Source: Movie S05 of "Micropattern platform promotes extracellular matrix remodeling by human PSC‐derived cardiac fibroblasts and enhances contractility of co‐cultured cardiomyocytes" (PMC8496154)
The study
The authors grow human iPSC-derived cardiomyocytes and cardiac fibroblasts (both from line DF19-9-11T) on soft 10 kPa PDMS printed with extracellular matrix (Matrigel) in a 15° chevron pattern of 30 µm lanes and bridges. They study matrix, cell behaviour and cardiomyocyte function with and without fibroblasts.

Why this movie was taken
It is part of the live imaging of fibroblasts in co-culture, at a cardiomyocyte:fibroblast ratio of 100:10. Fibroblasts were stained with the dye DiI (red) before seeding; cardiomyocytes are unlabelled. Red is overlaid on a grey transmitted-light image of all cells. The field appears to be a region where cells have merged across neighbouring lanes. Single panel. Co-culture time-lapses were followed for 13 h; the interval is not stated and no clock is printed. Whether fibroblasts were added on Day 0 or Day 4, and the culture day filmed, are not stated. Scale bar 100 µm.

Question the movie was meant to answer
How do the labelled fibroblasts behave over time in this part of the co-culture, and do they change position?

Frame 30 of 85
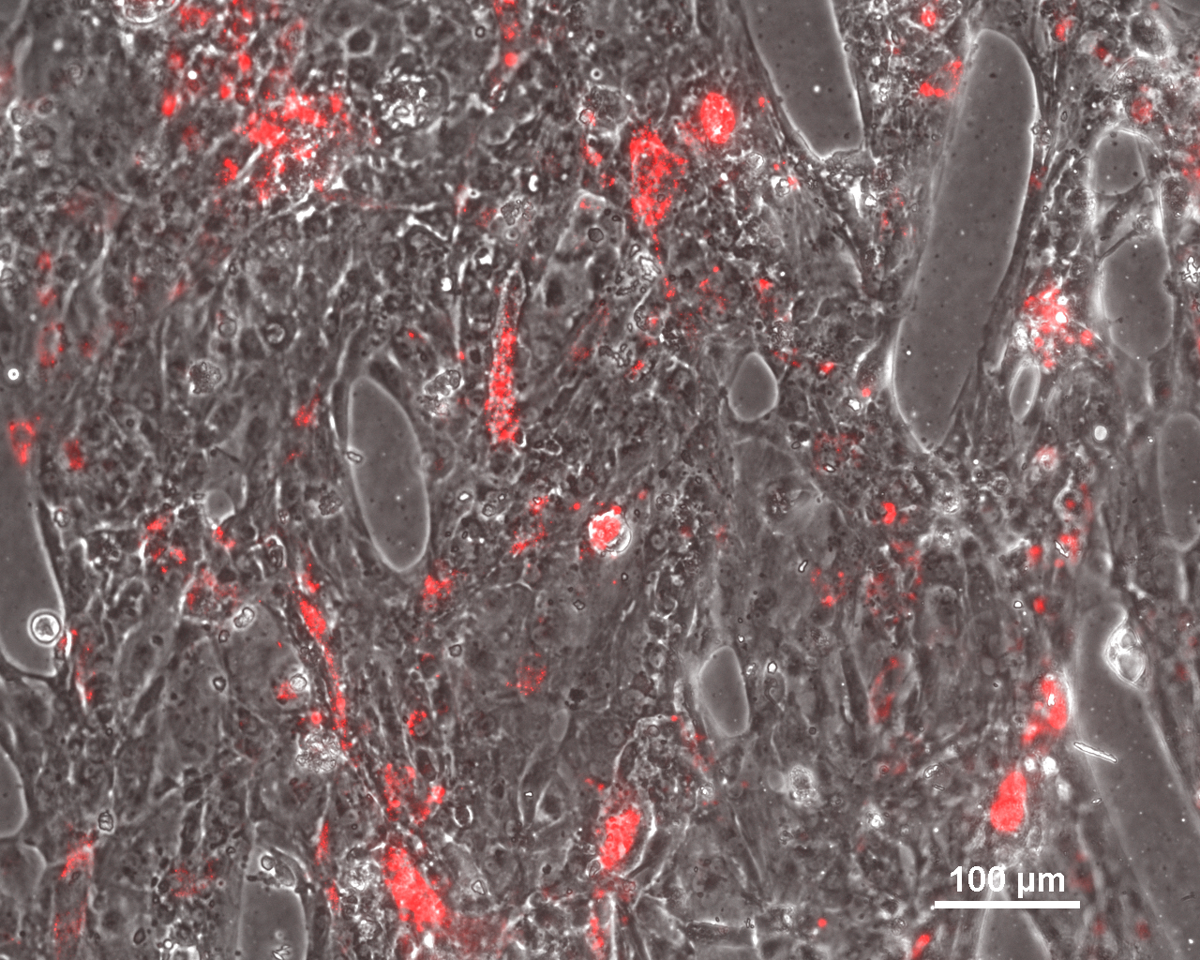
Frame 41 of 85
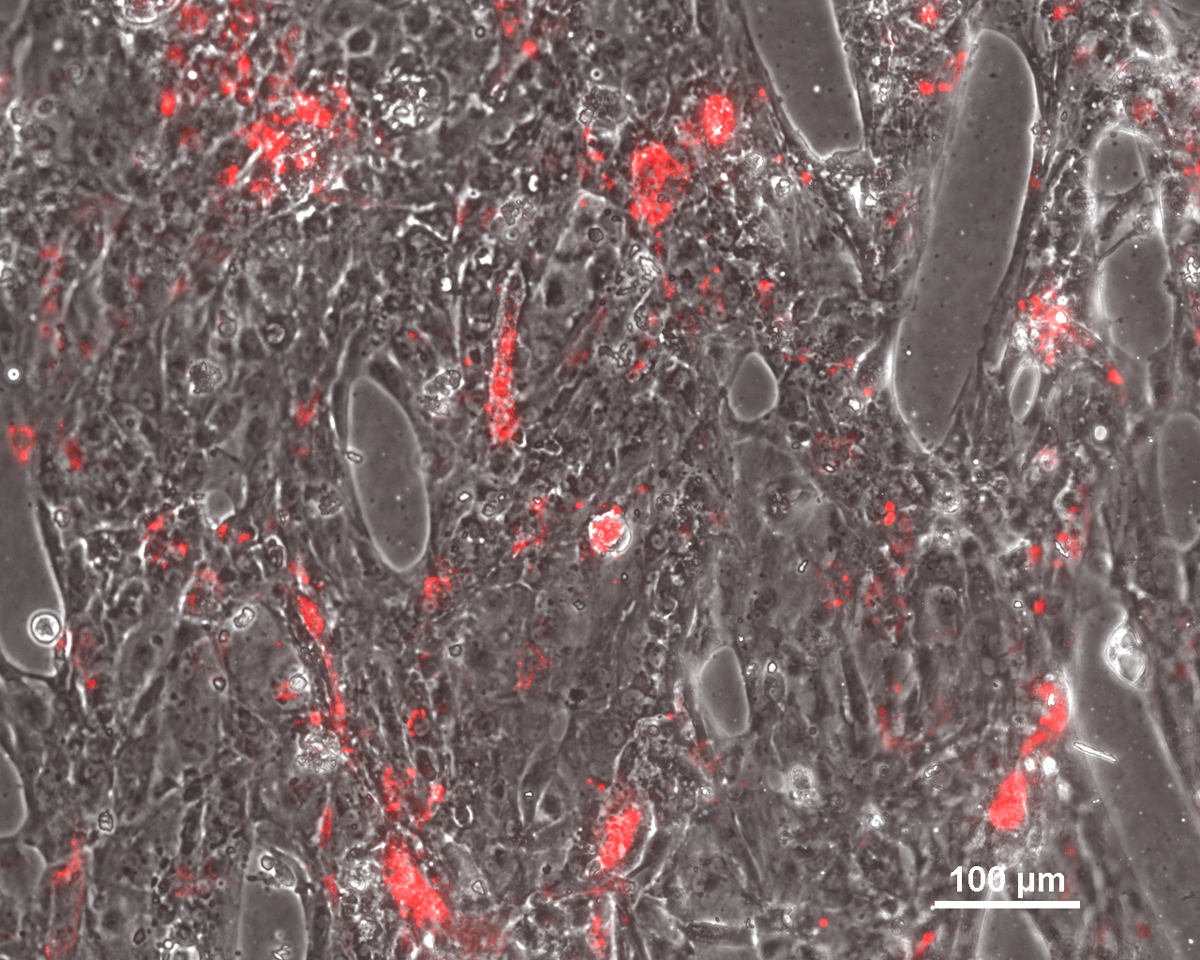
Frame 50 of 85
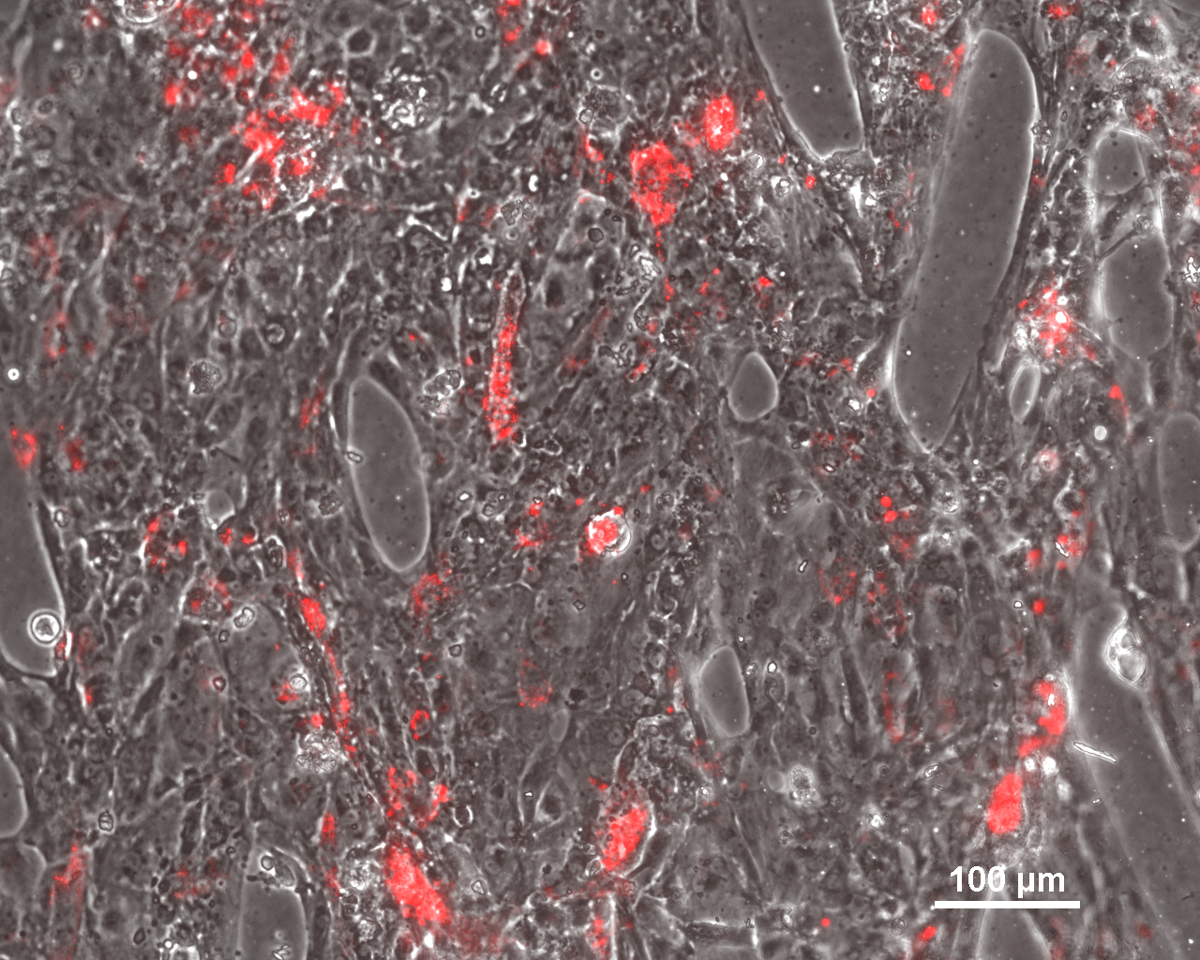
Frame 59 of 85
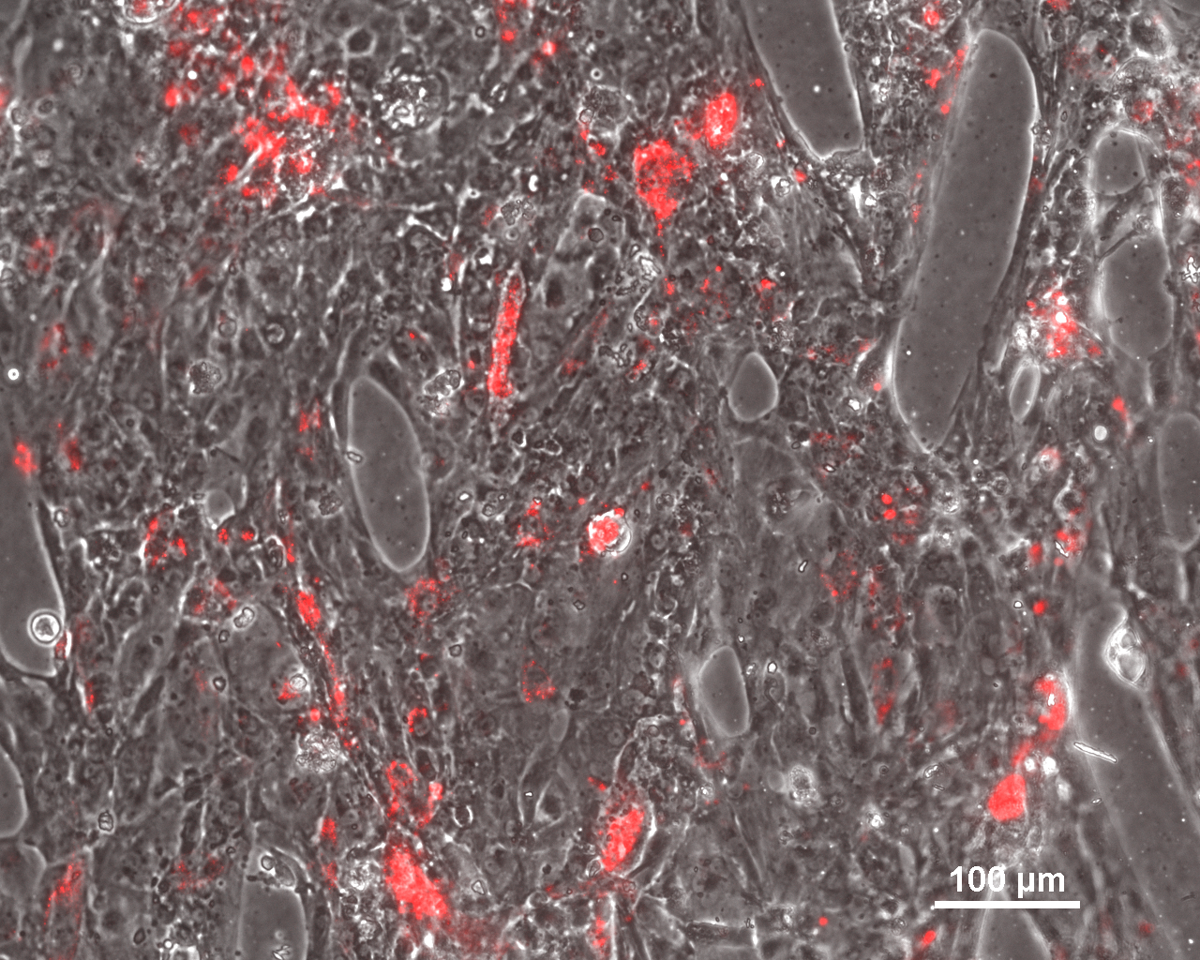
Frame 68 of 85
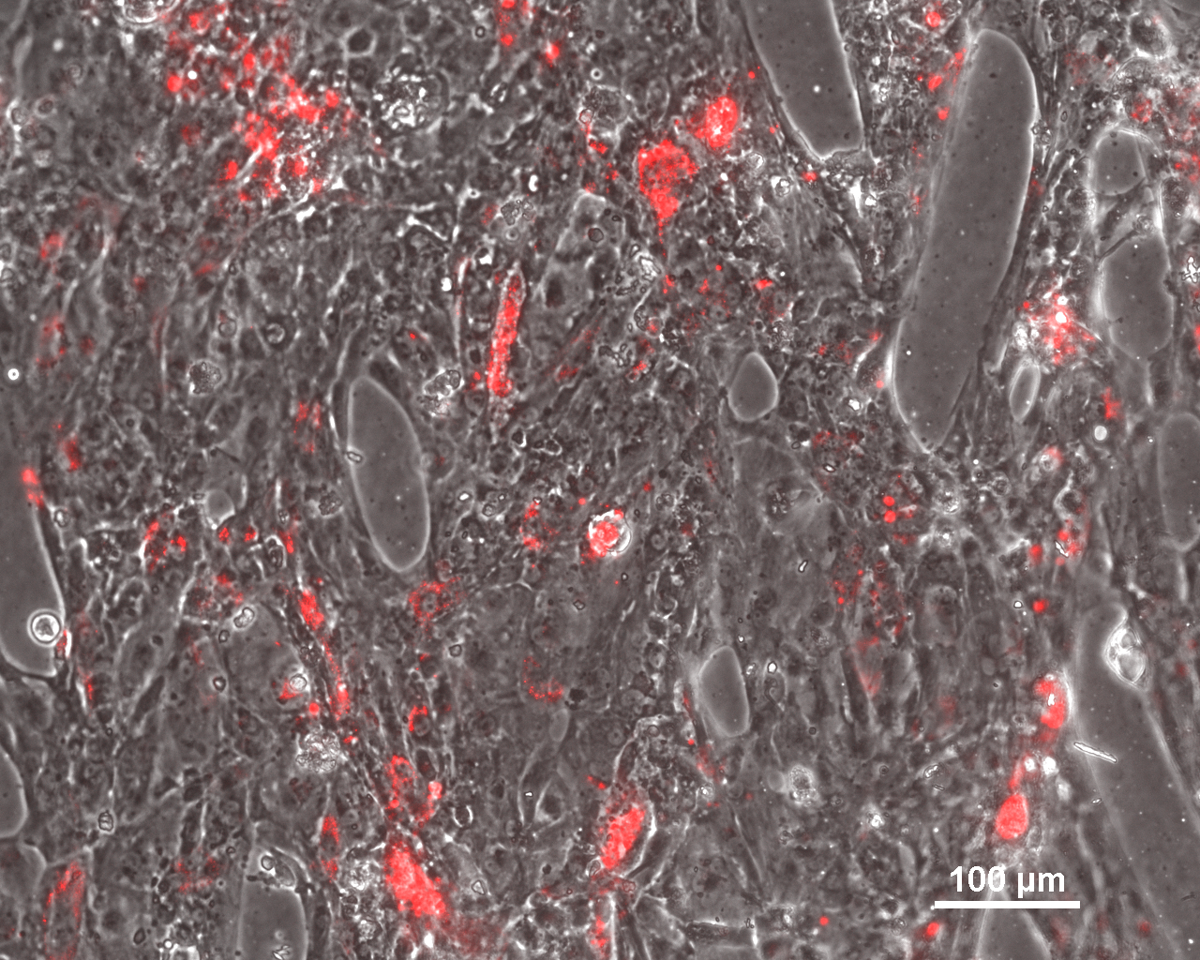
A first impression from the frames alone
Spindle's dye-filled lower end withdraws abruptly while the dye-poor upper end fills. Seen: after about 50 frames with both ends held, the DiI-filled lower end pulls back about 30 µm between frames 50 and 53. The previously dye-poor upper part fills with granules, the upper tip does not advance, and nothing re-extends by frame 85. Faint dye remains beyond the withdrawn end. Established: fibroblast tails can release suddenly when adhesions fail under actomyosin tension. Inference: here the contents seem to shift inside a nearly fixed outline, so this may be flow of cytoplasm or vesicles towards the anchored end, with a thin tail left behind, rather than simple tail retraction. The trigger is unknown; a pull from a beating neighbour is possible.

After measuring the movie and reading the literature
A stalled heart fibroblast suddenly shifts its body
In one dye-labelled heart fibroblast among heart muscle cells, the dyed body suddenly shifts about 27 µm within three frames, most likely the familiar letting-go of a crawling cell's rear; the 'fixed outline' around it is a single still grey picture repeated in every frame.

What cannot be tested comes first: the grey layer of this movie is a single still repeated through the file. Frames correlate at 0.9997 and differ by at most 3 grey levels, while the same test shows clear change in S03 and S04. The 'nearly fixed outline' and unmoving upper tip are properties of the overlay. They cannot support flow inside a fixed cell, and neither cell edges nor beating can be followed.

The dye event is real, in one cell, once. The lower border holds its place up to frame 50, then withdraws 44 px (about 30 µm) by frame 53 and stays. The dye median moves about 27 µm and the upper margin about 12 µm the same way. The dim upper part brightens several-fold and the vacated zone keeps only a faint trace. A whole-field scan finds no comparable loss: the other four detections are 259-277 px² against 1135 px². A small blip at frame 50, up to 3 px in single tiles, is too small to explain it. The ends were not quiet beforehand: the dyed body had drifted about 16 µm downward over the first 37 frames.

The likeliest reading is that the rear of a stretched fibroblast let go and was drawn into an existing upper process (about 0.75). This is inference. Against a simple hop, granules did not move as one block: lower ones shifted 19 px between frames 51 and 52 while mid-cell ones barely moved, and about 8% of the dye signal was not recovered. Internal flow is therefore not excluded (about 0.18).

The paper's lanes movie (S02, no cardiomyocytes) shows the relevant behaviour in one fibroblast. A bead beside its nucleus dwells for 8-12 frames, then moves 28, 56 and 44 px (19, 39 and 31 µm) in one or two frames, with the local background steady. Hops of this size need no beating neighbour; that does not show a neighbour played no part here. Another candidate in S02 proved gradual, and S01, S03 and S04 were not scanned, so I give no rate.

The passages read in the source say only that fibroblasts in merged regions were less motile, and the figures opened plot no single jumps. Stall, adhesion failure and sudden translation are described in PMC6414652; abrupt fibroblast tail retraction is background in PMC10881163. Only the setting is new. The practical point is a caution: in this movie, only the red layer carries time.

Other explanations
(1) Flow of vesicles or cytoplasm inside a stationary edge, about 0.18. For: weak dye in the upper process before and in the lower zone after; length nearly kept; granules do not move as a block. Against: its main evidence, the fixed outline, is the repeated still. Needs a membrane reporter; not excluded.
(2) Pull by a cardiomyocyte, about 0.05. Untestable here since grey is frozen. Against: no comparable loss elsewhere; hops occur in 1 cell without cardiomyocytes, which shows a pull is unnecessary, not that it was absent here.
(3) Stage, focus, bleaching or splice, about 0.01. The frame-50 blip is real but about 0.65 px field-wide and up to 3 px in single tiles, and the change persists to frame 85.
(4) Two labelled cells, about 0.01. One continuous body in every red-only frame viewed.

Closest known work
Nearest: PMC6414652 (opened, passages). Mesenchymal cells, fibroblasts included, stay stagnant, then apparent trailing-edge adhesion failure gives sudden translation along the fibre axis; it also cites Chen's retraction-induced migration on glass. Same: dwell, abrupt rear withdrawal, shift along the axis. Differs: suspended 3D fibres, matrix recoil measured, no cardiomyocytes. Left as new: only the setting (one cell in a merged cardiomyocyte sheet), not a new behaviour.
PMC10881163 (opened, passages): states as background that fibroblasts show 'irregular, abrupt retractions of a narrow trailing edge'; studies keratinocytes.
PMC11062138 (opened, passages): review of 1D lanes, stick-slip, oscillating back edges (10-60 min); other cell types.
PMC6941913 could not be opened; known only as a reference in that review.
PMC8496154 (source, passages): its S02 movie shows 1 hopping fibroblast.

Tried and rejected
Grey-channel drift, focus and outline tests on the main movie: flat because the grey layer is a still, so useless as controls; drift re-measured on red with the spindle masked. Rigid correlation of the whole spindle: uninformative, r at zero shift close to the best. High-pass granule matching used instead, and it did not show one shared shift. Threshold 'top' border noisy, quantiles used. S02 candidate at x=707: mostly gradual with debris carried along, not counted. Search for beating-driven detachment: nothing relevant in the hits shown. Not run: systematic hop scans of S01, S03 and S04, and a count of all labelled cells in the main movie.

